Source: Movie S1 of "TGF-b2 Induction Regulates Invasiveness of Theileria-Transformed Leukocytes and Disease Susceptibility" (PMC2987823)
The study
Theileria parasites infect and transform cattle leukocytes. The authors compare infected cells from different cattle breeds and from a vaccine line, and test whether TGF-β signalling affects gene expression, movement through matrix, cell shape and the actin cytoskeleton.

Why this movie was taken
It is the untreated control for a companion movie of cells given the TGF-β receptor inhibitor SB431542. Bovine macrophages transformed by Theileria annulata were kept on glass in growth medium for 48 h, then filmed. The exact cell line is not stated. Single panel, transmitted-light DIC (grey); there is no fluorescent marker, so the shading shows relief, not a protein. Scale bar 6 µm. The printed clock runs from about 3 s to 34 min 24 s; about 35 of the 103 frames are distinct, which fits the stated 1 min interval. The caption gives 150 min of recording, which does not match the clock; use the clock.

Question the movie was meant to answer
What are the shape, cell edge and movement of untreated infected macrophages on glass over time?

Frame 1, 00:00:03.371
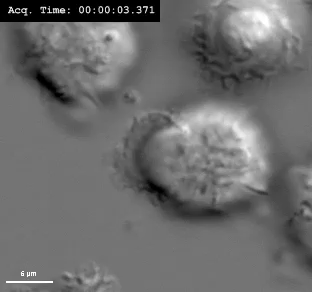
These are bovine macrophages whose cytoplasm houses a *Theileria annulata* schizont. From other work, the parasite lies free in the cytosol, hijacks host signalling to keep the cell dividing and surviving, and makes it invasive. Movement depends on the host's own actin: Arp2/3-driven branched assembly pushes out thin sheets and ruffles, adhesions grip the substrate, and myosin II pulls the body along. TGF-β can feed into this through Smad-dependent transcription and Rho-family signalling. With no inhibitor here, any autocrine TGF-β loop is left intact, making this the baseline for the SB431542 movie.

After 48 h on glass, the cells are attached but poorly spread, with tall, rounded bodies. The central cell is asymmetric: a thin, ragged-edged lamella, about 3–4 µm wide, fans out along one side of a body roughly 15 µm across, while a fine process, possibly a retraction fibre or a surface fold, lies on the opposite side. This suggests front–rear polarity, but one frame cannot show whether the cell is moving. A neighbour carries short folds or ruffles around its domed body, so an irregular, probably actin-rich edge is not unique to one cell. DIC cannot identify the schizont within the granular cytoplasm.

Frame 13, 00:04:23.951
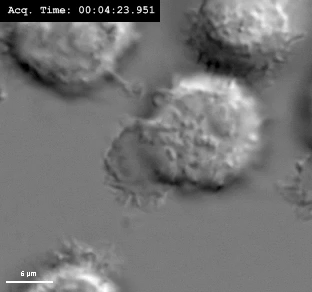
The untreated macrophages are remodelling their edges within minutes, but protrusion and travel are not always coupled. The central cell keeps its lamella on the same side and spreads it to roughly 5–6 µm, with the rim fringed by short folds. Meanwhile its body shifts steadily about 3 µm sideways, toward the neighbour above, so part of the widening comes from the body pulling off the attached sheet. Probably Arp2/3 actin assembly and adhesions hold the sheet while myosin II repositions the body; the simple front–rear polarity I suggested is not yet supported. At 2–3 min a faint strand, perhaps the fine process seen at the start, runs from opposite the lamella toward a cell at the right; by 4:24 it can no longer be made out.

The lowest cell behaves more classically, its body following a ruffled fan by a few micrometres. The upper-right cell swells within a minute into a smooth bulge carrying a sharp-edged disc (2:24), then is spiky again by 4:24. The central cell stays sharp meanwhile, so local swelling, blebbing or lifting is likelier than a general focus change. The upper-left cell now has a thin process reaching a small body that was already on the glass, perhaps probing or a tether.

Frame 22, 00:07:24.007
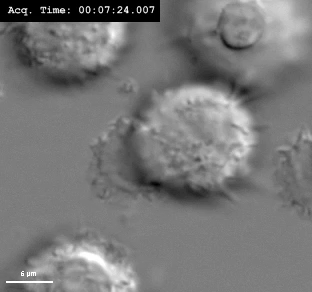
The central macrophage now lets its body follow its protrusion. The lamella rim pushes out a further 1.5–2 µm on the same side. The body drifts sideways about 1 µm more in the first minute, then reverses and moves back by 2–3 µm, away from the upper-right neighbour. This revives front–rear polarity, probably with Rac/Arp2/3 extending the front while myosin II draws the body in. Fine spikes now mark the opposite margin, perhaps retraction fibres, though filopodia look the same here.

The lowest cell's body also advances, by roughly 2–3 µm, into its shortened ruffled fan. The upper-left cell lost its process within a minute, leaving the small body on the glass, so that contact was brief.

In the last minute the upper-right cell's spiky skirt again gives way to a blurred mass with a sharp, smooth disc about 6 µm across, five minutes after it first did so. The repeat in the same cell makes a passing neighbour unlikely; it has probably lifted, swollen or blebbed, though DIC cannot say which.

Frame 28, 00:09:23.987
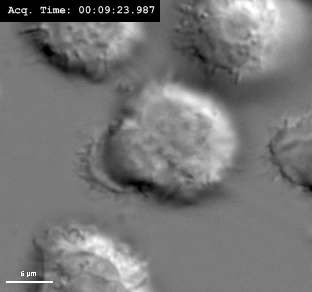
The central macrophage completes another step of crawling, in a readable order: body first, then edge. In the first minute the lamella rim holds roughly still while the body pushes a smooth, rounded lobe about 3 µm over it; in the second minute the rim advances about 2 µm. The rear margin follows by 2–3 µm and loses nearly all its spikes, so rear adhesions have probably released. The smooth lobe suggests cytoplasm driven forward by myosin II contraction, whereas the fringed rim fits Arp2/3-driven actin growth. The fold along the sheet may be a ruffle or buckled membrane.

The lowest cell continues 1–2 µm behind its ruffled front. At the right, another cell exchanges a broad, ragged margin for a tighter, filopodia-like fringe.

The upper-right cell's disc fades in place and its spiky dome returns, favouring transient lifting or blebbing over another cell drifting across, though a focus change could contribute.

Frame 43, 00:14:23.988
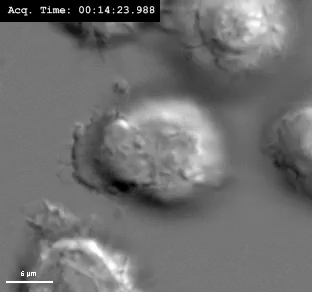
The central macrophage keeps its front but holds on to only part of its last step. Within a minute the lobe that had pushed over the lamella withdraws about 2 µm, re-exposing a ruffled sheet about 6 µm wide. The body then creeps forward again over three to four minutes while its rear comes in 1–2 µm, leaving it more oval. The rim gains under 1 µm net. Probably the attached actin sheet outlasts cycles of myosin-driven push and recoil, keeping polarity persistent while travel stays slow. The small body on the glass shifts only about 0.5 µm, so slow field drift cannot explain the larger movements. A faint strand runs from the rear toward the right-hand cell at 10:24, then is hidden as that cell spreads.

The lowest cell extends a ragged fan about 2.5 µm ahead of a nearly stationary body, while the upper-left cell retreats several micrometres, so their motion is uncoordinated.

The upper-right cell's blurred disc returns at 12:24, five minutes after the last, and stays about two minutes. The right-hand cell now shows a similar disc as its margin swells to about 3 µm from the central cell, then draws back. The central lamella stays resolved, so reversible lifting or swelling remains plausible, but the shared timing keeps a focus contribution open.

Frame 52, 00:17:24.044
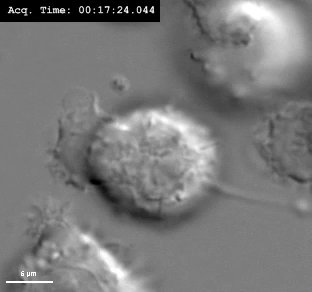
The central macrophage now makes net progress, front and body together. Its rim first breaks into filopodia-like spikes, then in the last minute fills out into a smoother sheet with a rounded lobe reaching 3–4 µm toward the small body on the glass. This fits branched actin filling between bundled spikes. The cell body follows by about 2 µm, the rear by only 1 µm.

From that rear, a thin process about 11 µm long becomes clear and ends in a nearly stationary knob. The rear has retreated too little to have spun it out now, and a faint strand already ran from this side toward the right-hand cell at 10:24. An older strand uncovered by that cell and brought into better focus is therefore likelier than a rapid extension; it could be a retraction fibre or a tether.

The lowest cell's rounded body becomes a cone pushing into its fan. The upper-right cell's spiky dome swells into a blurred, smooth bulge within a minute, again five minutes after the previous onset, while the central and right-hand cells stay sharp. That favours local lifting, swelling or blebbing over a general focus shift.

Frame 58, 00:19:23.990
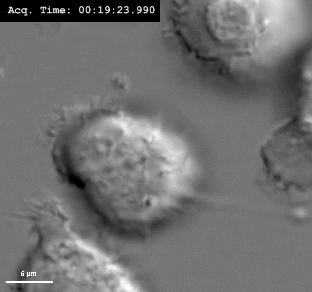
The central macrophage keeps crawling by moving its body over a front that is no longer extending. Its forward lobe pulls back about 1.5 µm in the first minute, so that reach toward the small body was transient, and the sheet's upper edge then becomes a filopodia-like fringe. The outer rim gains almost nothing while body and rear each advance about 2.5 µm, narrowing the lamella. Probably front adhesions hold while myosin II drives the body forward and rear adhesions yield, with actin assembly at the edge balanced by retraction.

The rear process lengthens from about 11 to 14 µm as its base moves with the cell and its knob shifts only about 1 µm. It now behaves like an anchored retraction fibre or tether, whatever its origin.

The lowest cell's compact fan becomes a spray of spikes 2–4 µm long on a narrow neck. The upper-right bulge resolves within a minute into folds, then a dome with a ragged skirt, so that swelling was again reversible. Another cell appears against the right-hand cell.

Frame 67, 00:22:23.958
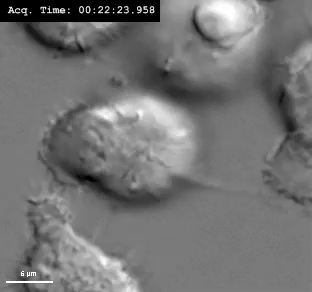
The central macrophage repeats its push-and-recoil cycle, with the front gaining ground before the body. Over two minutes the body rounds up and creases while its rim advances about 2 µm, re-exposing a spiky lamella 5–6 µm wide. In the last minute, granular cytoplasm floods over most of that sheet and the rim slips back slightly. Probably actin assembly lays down an adherent front, then myosin-driven contraction refills it. The rear comes in about 2 µm in the first minute but gives nearly all of it back, so the cell mainly elongates, while its body swings 2–3 µm toward the upper-right neighbour.

The rear process follows its moving base. Its knob shifts about 2 µm and is then lost, but at the margin of the lower right-hand cell, which the strand still meets at 22:24. That neighbour has probably covered the knob, so an anchored tether remains plausible.

Where the strand meets that cell, a smooth sphere about 3 µm wide appears at 20:24 and is gone a minute later, as a bleb would be, though a drifting vesicle is possible. The lowest cell gathers its spikes into a ruffled neck, the upper-left cell returns, and the upper-right cell bulges again at 22:24, keeping its roughly five-minute spacing.

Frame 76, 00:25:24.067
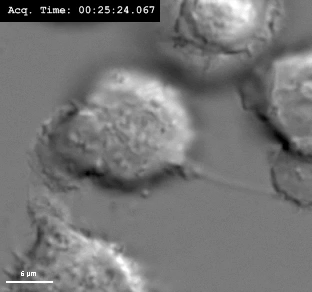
The central macrophage again separates edge growth from body movement. In the first minute its cytoplasm recoils about 2 µm off the sheet it had just filled. The lamella then regrows to a rim roughly 1 µm beyond its starting position and folds into ruffles. Meanwhile the body rounds and swings 2–3 µm sideways, gathering pace so that about half comes in the last minute, until its dome overlaps the small body on the glass. Overlap alone does not show capture. Persistent actin assembly at the front, with contraction pulling the body off-axis, probably explains this.

The rear process persists, running straight from the cell's base to the margin of the lower right-hand cell. It stays joined to that side as the body swings, as an anchored tether would.

The lowest cell thins its ruffled neck into a faint veil that meets or overlaps the central lamella. The upper-right bulge collapses into stacked folds, then a ragged skirt. The right-hand cell becomes angular and ends with a thin flap about 4 µm wide, while the upper-left cell withdraws.

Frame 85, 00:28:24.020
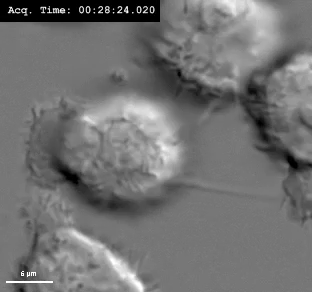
The central macrophage undoes its sideways swing while keeping its front. Its body holds position at first, then moves about 3 µm back from the upper-right neighbour, mostly in the last minute. This uncovers the small body still on the glass, so the overlap was not capture. Its lamella turns spiky, folds, then becomes spiky again, with a net rim gain under 1 µm. Probably front adhesions hold while cortical contraction swings the body; new furrows and short folds suggest slack membrane.

The rear process follows its base and stretches to about 13–14 µm while its far end barely shifts, although the lower right-hand cell changes from a smooth disc to a ragged flap. This supports an anchored tether.

The upper-right cell sends a pointed process to the central margin, bulges at 27:24, again five minutes after its last bulge, then advances several micrometres with a shaggy edge. Contact repulsion is possible, but the central cell has swung unprompted before. The right-hand cell loses its flap and becomes spiky within a minute; the lowest cell's veil bunches into a fan, then thins again.

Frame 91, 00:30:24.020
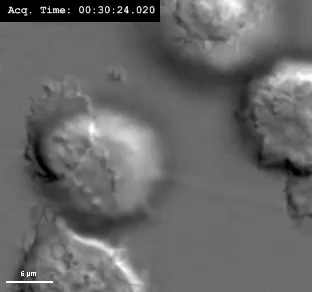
The central macrophage separates the direction of its protrusion from that of its body. In the first minute the body swings about 2 µm toward the lowest cell. In the second it crawls forward over the lamella, its rear coming in about 2 µm. The outer rim stays put, but the sheet spreads sideways by 2–3 µm, away from the swing, as a ruffled fan. Probably held front adhesions give myosin II something to pull on while Arp2/3 assembly shifts to the lamella's flank. The rear surface loses its folds and becomes a smooth cap, perhaps from cortical tension or swelling, though image smoothing may exaggerate this.

The rear process fades but still reaches the lower right-hand neighbour; it may be thinning under stretch or leaving focus, and no break is visible.

The upper-right cell withdraws its pointed process and retreats 2–3 µm, turning from shaggy to a smooth bulge, so its advance was temporary. The right-hand cell loses most of its spikes, while the lowest cell narrows its fan to a cone.

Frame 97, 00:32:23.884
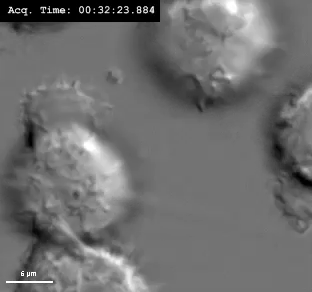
The central macrophage swings its body around a front that stays in place, ending hard against the lowest cell. Its rear side comes in about 1 µm in the first minute and nearly 3 µm in the second, while the body slides over the lamella's outer flank. The exposed sheet is now about 5 µm wide and spiky, its far rim almost unmoved, so front adhesions probably act as a pivot while contraction turns the body. The smooth rear cap wrinkles again within a minute, as expected if tension or swelling had only briefly flattened the membrane.

The lowest cell puts out short spikes on its free flank, and its ridge now overlaps or touches the central body; DIC cannot show whether they adhere. The rear process grows very faint but can still be followed for most of the way toward the lower right-hand cell, so thinning or defocus is likelier than release.

The right-hand cell withdraws 4–5 µm, exposing a ragged flap beside it. The upper-right cell's smooth skirt gives way to folds and a pointed process, advancing 3–4 µm, mostly in the last minute, as the central cell moves off.

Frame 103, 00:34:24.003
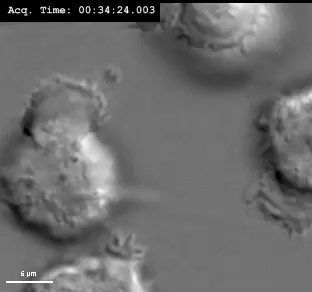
The central macrophage breaks its contact with the lowest cell but keeps its lamella. Its body swings about 2 µm away from the rear-process side over the two minutes. By the end it pushes a narrow granular lobe into the lamella base, pinching a neck there, while the outer rim moves less than 1 µm. Probably a contracting cortex squeezes cytoplasm toward an adherent front. The rim itself passes from spikes and folds to a curled edge.

The lowest cell's ridge recedes, opening a gap of about 2 µm with no visible tether, so the contact was not lasting; it then raises a spiky ruffle beside the gap. At 33:24 the rear process still runs most of the way to the lower right-hand cell. In the last frame its first 6 µm are distinct and only a faint line continues beyond, so release of the far end is neither shown nor excluded.

The upper-right cell retracts its pointed process and withdraws about 5 µm, ending smooth-edged with stacked folds. The right-hand cell turns spiky, then skirted, as the flap below spreads about 3 µm. To the end, these untreated cells remodel edges quickly, and slow, irregular steps have carried the central body about one body length.

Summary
These *Theileria*-transformed macrophages move on host machinery. Probably Arp2/3-driven actin builds thin, adherent sheets, while myosin II contraction repositions a tall, weakly spread body. In other work, lamellipodia drive infected cells on flat surfaces (PMC3953445), and Rho-kinase supplies contractile force in matrix (PMC3782453).

The central cell began with a lamella beside its body (00:03), pushed a lobe over it (9:24), then recoiled. It advanced again between 14 and 19 min, as a fine rear process became clear, and mainly swung back and forth until 28 min. From 28:24 to 34:24 its body moved about 8–9 µm and slid around the lamella, which finished on its flank, roughly a quarter turn from the starting axis.

Net body displacement was about 17 µm, roughly one body length, or 0.5 µm/min, after allowing for a slow field drift of 3–4 µm shown by the small body on the glass. The outer rim gained about 9 µm.

Neighbours changed between spikes, folds, skirts and bulges within minutes, without coordinated direction. Contacts between cell bodies and edges were brief.

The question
The movie answers it partly. Untreated cells stay rounded or oval and tall, with local lamellae rather than broad flattening (00:03, 19:24, 28:24). Their edges are dynamic: a ragged lamella at 00:03, a lobe and fringed rim at 9:24, a spray of spikes on the lowest cell at 19:24, and a curled rim at 34:24. Movement is slow and irregular, yet displaces the central cell by about one body length.

Only that cell stays in view well enough to measure, and focus varies. DIC shows neither actin, adhesions nor the schizont. Nothing here tests whether TGF-β drives this behaviour; TNFα also enlarges lamellipodia in infected macrophages (PMC3953445). That requires the SB431542 movie and counts across many cells.

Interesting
1. The body pivots around a persistent lamella (28:24 to 34:24). Front adhesions may outlast changes in the contraction axis, so parasite-transformed cells reorient without rebuilding a front. The uncoupling is clear; the mechanism is a guess. Test: image LifeAct and paxillin by TIRF, with blebbistatin or CK-666.

2. The upper-right cell swells from folds to a smooth bulge about every five minutes (2:24, 7:24, 12:24, 17:24, 22:24 and 27:24), then refolds; the central cell does not share this rhythm. It could be cyclic contraction with blebbing, swelling or partial lifting, using folds as a membrane reserve. Confidence is moderate that something local recurs, low on which: the spacing equals five one-minute images, the right-hand cell shares one episode, and a focus cycle that affects tall cells most is not excluded. Test: faster z-stacks with membrane and actin markers, or myosin inhibition.

3. The rear process is probably long-lived: a faint strand lies on that side at 2–3 and 10 min. It spans about 14 µm at 19:24, meets a neighbour's margin from about 21 min and can still be traced most of the way there at 33:24. It may be a retraction fibre, tether or intercellular bridge. At 34:24 only its first 6 µm are distinct, so its final attachment is uncertain. Confidence in its identity is low. Test: membrane dye, integrin and tubulin staining, electron microscopy, and dye transfer between cells.

